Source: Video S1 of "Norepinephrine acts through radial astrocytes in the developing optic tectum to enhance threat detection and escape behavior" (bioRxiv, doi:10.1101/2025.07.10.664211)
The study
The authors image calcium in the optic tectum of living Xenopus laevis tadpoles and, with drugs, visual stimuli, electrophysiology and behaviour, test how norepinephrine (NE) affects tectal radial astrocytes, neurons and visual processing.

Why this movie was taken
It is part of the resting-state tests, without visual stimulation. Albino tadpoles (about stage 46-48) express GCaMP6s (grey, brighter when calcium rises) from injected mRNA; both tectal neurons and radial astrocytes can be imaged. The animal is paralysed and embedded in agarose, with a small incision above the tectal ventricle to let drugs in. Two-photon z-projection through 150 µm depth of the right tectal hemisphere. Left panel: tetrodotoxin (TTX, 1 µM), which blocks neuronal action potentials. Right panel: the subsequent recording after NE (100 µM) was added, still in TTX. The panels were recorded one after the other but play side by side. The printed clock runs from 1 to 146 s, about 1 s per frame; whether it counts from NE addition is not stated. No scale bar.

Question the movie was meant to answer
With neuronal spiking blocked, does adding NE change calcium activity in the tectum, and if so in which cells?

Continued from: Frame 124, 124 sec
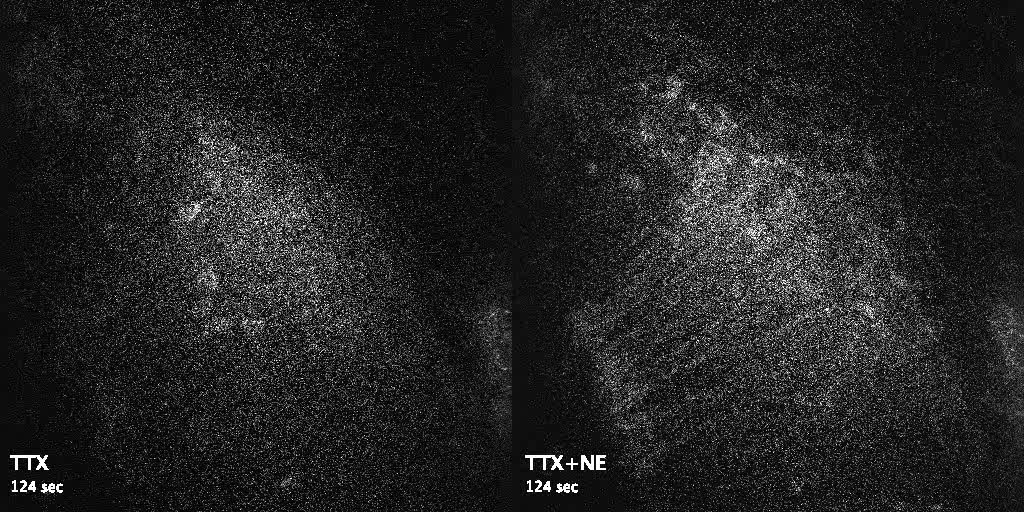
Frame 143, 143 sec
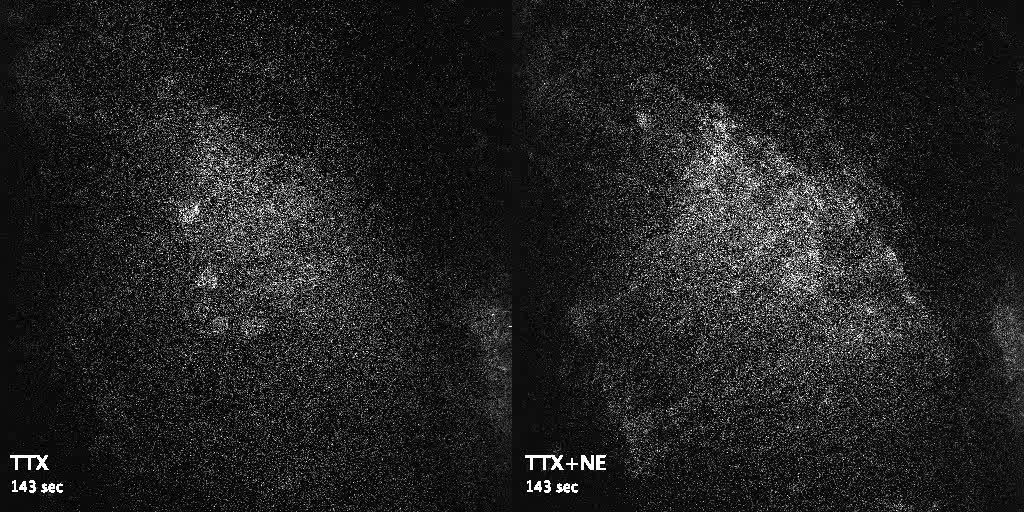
The radial astrocytes are still generating local calcium events late in the NE recording, and these now strengthen at the pial edge while the ventricular somata keep fading, to about a fifth of their peak rise. From 137 seconds a short stretch of the endfoot line brightens, then lengthens by 143 as nearby outer neuropil rises with it. The smaller, briefer events I described were therefore not a steady run-down. In deeper neuropil, one spot fades by 133 and another appears elsewhere by 137, broadening into a patch by 143. Near the end of the field, activity alternates between outlying knobs and the neuropil margin. Such scattered reactivation suits sustained receptor drive with locally refilling stores. The somata do not follow, so these events probably remain confined to distal processes, though neuronal neurites could contribute.

Under TTX alone, an angular cell with processes lights up outside the tectum from about 127 to 137 seconds, peaking near 132. Its position matches the possible meningeal cell that flared in the NE recording, so it is probably the same cell and its flares need not be caused by NE. Tectal cells still show no coordinated rise.

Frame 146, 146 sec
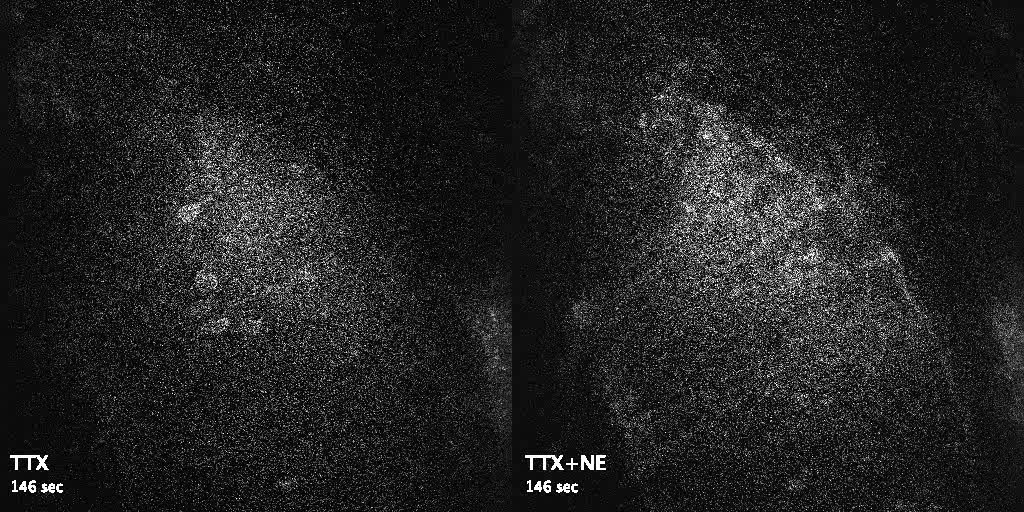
The radial astrocytes end the recording with local calcium events still turning over in their processes, about two minutes after the broad response. At the end of the field, one outlying knob fades after 144 seconds as a neighbouring arc and short segments of the outer neuropil margin strengthen, then soften by 146. The deeper patch narrows to a compact spot at 144 to 145 and blurs again, much as another did near 95 seconds, so a small site again holds calcium longest. The endfoot line stays raised while the ventricular somata remain weak.

Under TTX alone, the same few probable neurons persist without recruiting neighbours, whereas in the NE recording they no longer stand out from their surroundings. NE exposure was thus accompanied by a coordinated calcium rise despite spike block, most convincingly in radial astrocytes, which probably respond through their own adrenergic receptors, and without a matching rise in the neuronal somata that can be followed. The movie cannot identify the receptor, exclude spike-independent transmitter input to the astrocytes, or, with sequential recordings and no vehicle control, rule out effects of time or solution addition.

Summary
Radial astrocytes span the tectum, with somata at the ventricle, processes through the cell-body layer and neuropil, and endfeet at the pia. In other animals, norepinephrine raises astrocyte calcium mainly through α receptors, especially α1, and IP3-driven store release [PMC12265949, PMC8021869], and probably does so here. With spikes blocked, the NE recording opens with calcium already high in part of the neuropil. The response fills and widens, peaking in the neuropil near 10 s; parallel radial processes and the ventricular soma band show clearly by 14 s. By 21 s it has moved along the hemisphere as the first territory eases. The neuropil falls to half its peak by about 31 s and to about a fifth by 54 s, while the somata stay within about a fifth of their maximum until after 80 s and fade to half only near 115 s. From 57 s a second rise, about a third the size of the first, levels off between 70 and 86 s; within it and afterwards asynchronous events recur in knobs, neuropil patches and, late, the endfoot line, to 146 s. Under TTX alone, a few ring-shaped somata, probably neurons, persist and isolated cells flash without recruiting neighbours. In the NE recording the same neurons are visible at first, but most fade within about 10 s as the astrocytes rise, and they do not recover.

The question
Yes: calcium activity is much higher and more coordinated in the NE recording than under TTX alone, most convincingly in radial astrocytes. The 14 s frame is the best evidence, since parallel processes link neuropil to the ventricular band, and at 35 s the band and pial line frame the full radial span. The neuronal somata that can be followed do not join; they lose contrast between 3 and 14 s and do not return when the field dims. The 105 and 146 s frames show that activity weakens but persists. The difference and main cell type are fairly clear, but neurites could contribute to the neuropil signal, only a few neurons can be followed, and spike-independent transmission is not excluded. One sequential pair without a vehicle control cannot separate NE from time or solution addition, and the onset is missed.

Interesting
1. Somata lag the neuropil in both rise and decay (14, 35, 48 s), and late process events occur without matching somatic surges. Processes may release calcium locally while somata integrate slowly, as described in mouse hippocampal astrocytes [PMC11089000]. The lag is fairly certain; its mechanism is not. Test by imaging single labelled astrocytes quickly in one plane, with IP3 uncaged in the process or soma.

2. Tectal neurons that hold steady signal under TTX fade in NE as the astrocytes rise (3 to 14 s). With spikes blocked, this could mean less spontaneous transmitter release onto them, direct adrenergic inhibition, or astrocyte-released ATP and adenosine. I am fairly sure of the fading, less that it is a calcium fall, since a depth shift could contribute. Test with a calcium-insensitive reference in neurons, an adenosine-receptor blocker, and astrocyte calcium suppression.

3. Distal knobs and neuropil patches reactivate after the broad response, some within 10 to 15 s. They may be endfeet or swellings whose stores refill under sustained receptor drive. A rounded patch that cleared early (21 to 28 s) also partly refilled by 67 s, which argues against a lasting vessel or focus change there. I am moderately sure of the recurrence, less of the structures' identity. Test with a membrane-labelled astrocyte reporter, store-pump blockade, and an α1 antagonist added after the first response.

